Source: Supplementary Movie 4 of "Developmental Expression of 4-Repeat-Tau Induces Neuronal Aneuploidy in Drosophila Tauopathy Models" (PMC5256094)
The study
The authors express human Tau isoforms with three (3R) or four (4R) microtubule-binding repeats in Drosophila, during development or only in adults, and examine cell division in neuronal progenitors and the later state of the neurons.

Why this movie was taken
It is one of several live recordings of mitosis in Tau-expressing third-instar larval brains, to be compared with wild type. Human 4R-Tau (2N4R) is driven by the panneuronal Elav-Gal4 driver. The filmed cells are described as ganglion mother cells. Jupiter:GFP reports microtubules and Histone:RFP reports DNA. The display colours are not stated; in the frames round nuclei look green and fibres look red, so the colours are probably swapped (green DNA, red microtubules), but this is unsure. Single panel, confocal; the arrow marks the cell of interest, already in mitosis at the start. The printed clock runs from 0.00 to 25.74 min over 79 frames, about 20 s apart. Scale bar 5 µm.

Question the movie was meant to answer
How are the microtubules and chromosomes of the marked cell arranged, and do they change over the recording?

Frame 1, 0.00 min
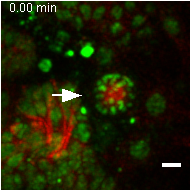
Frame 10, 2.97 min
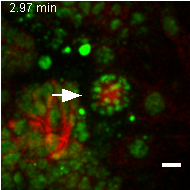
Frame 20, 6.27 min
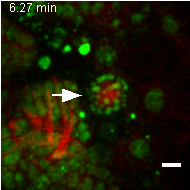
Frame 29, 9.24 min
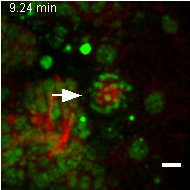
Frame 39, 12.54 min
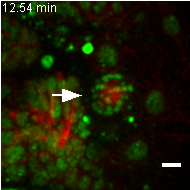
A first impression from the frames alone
The marked cell may be a neuroblast or polyploid glial cell, not a ganglion mother cell. Seen: the chromosome shell alone is about 10-11 µm across, wider than whole cells in the adjacent packed cortex. It sits in a sparse zone among isolated nuclei of roughly 5 µm and histone-rich debris, outside the compact cluster. Known: ganglion mother cells are small, larval neuroblasts are around this size, and some larval brain glia become polyploid and can enter mitosis. Inference: the giant figure could be a 4R-Tau-enlarged progenitor, a neuroblast, or a polyploid glial cell. If glial, high ploidy could be normal for it, and the ganglion mother cell or neuroblast timing used to call a delay would be the wrong control. The notes accept the ganglion mother cell label and do not raise this.

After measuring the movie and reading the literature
Giant dividing cell, type unknown, probably overloaded with chromosomes
One marked dividing cell in a Tau-expressing fly brain is about twice as wide as the separate nuclei around it and looks overloaded with chromosomes, which fits the giant Tau-induced cells the paper already reports, but no marker shows whether it is a ganglion mother cell, a neuroblast or a glial cell.

Cell type cannot be tested here: no lineage marker, membrane label, z-stack or parent cell is in any of the six movies. What follows concerns one cell.

Seen. The marked figure is large. Its chromosome shell is 9-10.5 µm across, 1.9 times two isolated nuclei in the same field. It stays so for 79 frames, with one central microtubule mass and no anaphase. It shows 14-20 chromatin maxima and about 3-5 times the in-plane histone signal of an isolated nucleus. The reader's observation is confirmed.

Measurements against an easy conclusion. Maxima per area are the same as in Movies 1-3 (0.18-0.27 against 0.15-0.26 per µm2), so the count mostly restates size. At printed scale, a control cell in Movie S5 is wider (about 12 µm), as is a Tau cell in S6 (12-14 µm). All bars are 18-19 px and S5/S6 centrosomes would be about 2.5 µm, so I suspect the scale there, but cannot prove it. By ratio to nearby nuclei, 0 of 5 other movies reach 1.9; they give 0.5-1.2, from one to three figures each.

Interpretation. That the ganglion-mother-cell label is unproved for this cell is right. The full Methods give no rule for naming filmed cells, and the text itself names both neuroblasts and ganglion mother cells as expressing Tau. Which alternative is true is untested. The paper's fixed data favour a Tau-made polyploid progenitor: circular figures with increased DNA are about 5% of 1985 Tau mitoses and not plotted among 1171 controls, and spreads above 4n are about 18% of 302 Tau spreads. I give this 0.75, with neuroblast origin 0.45, since neuroblasts divide repeatedly, express Tau, and show abnormal chromosome number under hTau in PMC4833329. The failed-division mechanism is inferred, never seen. A near-diploid arrested neuroblast is 0.10; control neuroblasts are already large. Glia are 0.12: larval subperineurial glia do endomitose, and their absence from control squashes is weak evidence, because squashes may miss them.

The worry about the timing control barely touches this cell: neither entry nor exit is filmed, while Fig. 5A ends at telophase or exit.

Verdict: a real giant figure, of the class the paper already reports, with a cell-type label that no shown marker supports. The caution is sound but modest. Deadpan, Prospero and Repo staining of circular figures would decide it.

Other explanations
1. Polyploid ganglion mother cell (inside the 0.75 above; most of the 0.30). For: legend label, Tau stated to be in these cells. Against: it normally divides once, so it would need to re-replicate after failure (inference). Needs Prospero; not run.
2. Near-diploid neuroblast held in prometaphase, chromosomes spread, 0.10. For: neuroblasts are large; maxima per area are ordinary; Sup Fig. 3A shows Tau cells with roughly ten or so separated bodies, called aneuploid (by eye). Against: 14-20 maxima and 3-5 fold signal in one section. Needs z-stack or spread of this cell; not run.
3. Glial cell, normally polyploid or also Tau-affected, 0.12. For: subperineurial glia use endomitosis in larval brain, about 70% multinucleate by third instar (PMC5818001); sparse setting. Against: circular class not plotted in 1171 control mitoses, but glia may be missed or excluded in squashes, so this is not a real test. Needs Repo; not run.
4. Scale or focus artefact making it look large, 0.03. For: doubtful bars in S5/S6. Against: ratio 1.9 within the movie, stable over time.

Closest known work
Nearest: PMC4833329 (opened): hTau inhibits Klp61F; with a neuroblast driver, larval cells called neuroblasts show monopolar spindles and abnormal chromosome number, not seen in controls. Same cause and probably an overlapping cell class; fixed tissue, no count of giant circular figures in the passages read.
PMC5256094 (source, opened): same circular, high-DNA figures and above-4n spreads; differs only in naming the filmed cells ganglion mother cells without a shown marker.
PMC5818001 (opened): larval subperineurial glia endocycle and endomitose, giving multinucleate cells; no Tau; my word searches found no description of mitotic-figure shape.
PMC7447450, PMC7583314 (abstracts only): adult-brain polyploidy; elav/repo Gal4 lines. No claim rests on them.
What is left as new: only the caution that this filmed cell's type is unproved, plus the doubtful scale in S5/S6.

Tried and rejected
Number of maxima as proof of ploidy: dropped, since maxima per area match other movies. Six- to seven-fold histone ratio: replaced by 3-5 fold after background matching. Claim that no other movie has a figure this wide: withdrawn, because control S5 and Tau S6 are wider at their printed bars. Giant cell in S2 as a repeat: dropped, it is interphase. Tau enlarging neuroblasts in Sup Fig. 2: one cell each, similar size. Packed-cell peak spacing 1.7-2.1 µm: splits nuclear texture, not used. Radial profile for cell edge: none found. Cross-movie DNA totals: gain and zoom differ. Searches for polyploid neuroblast papers found no direct match.

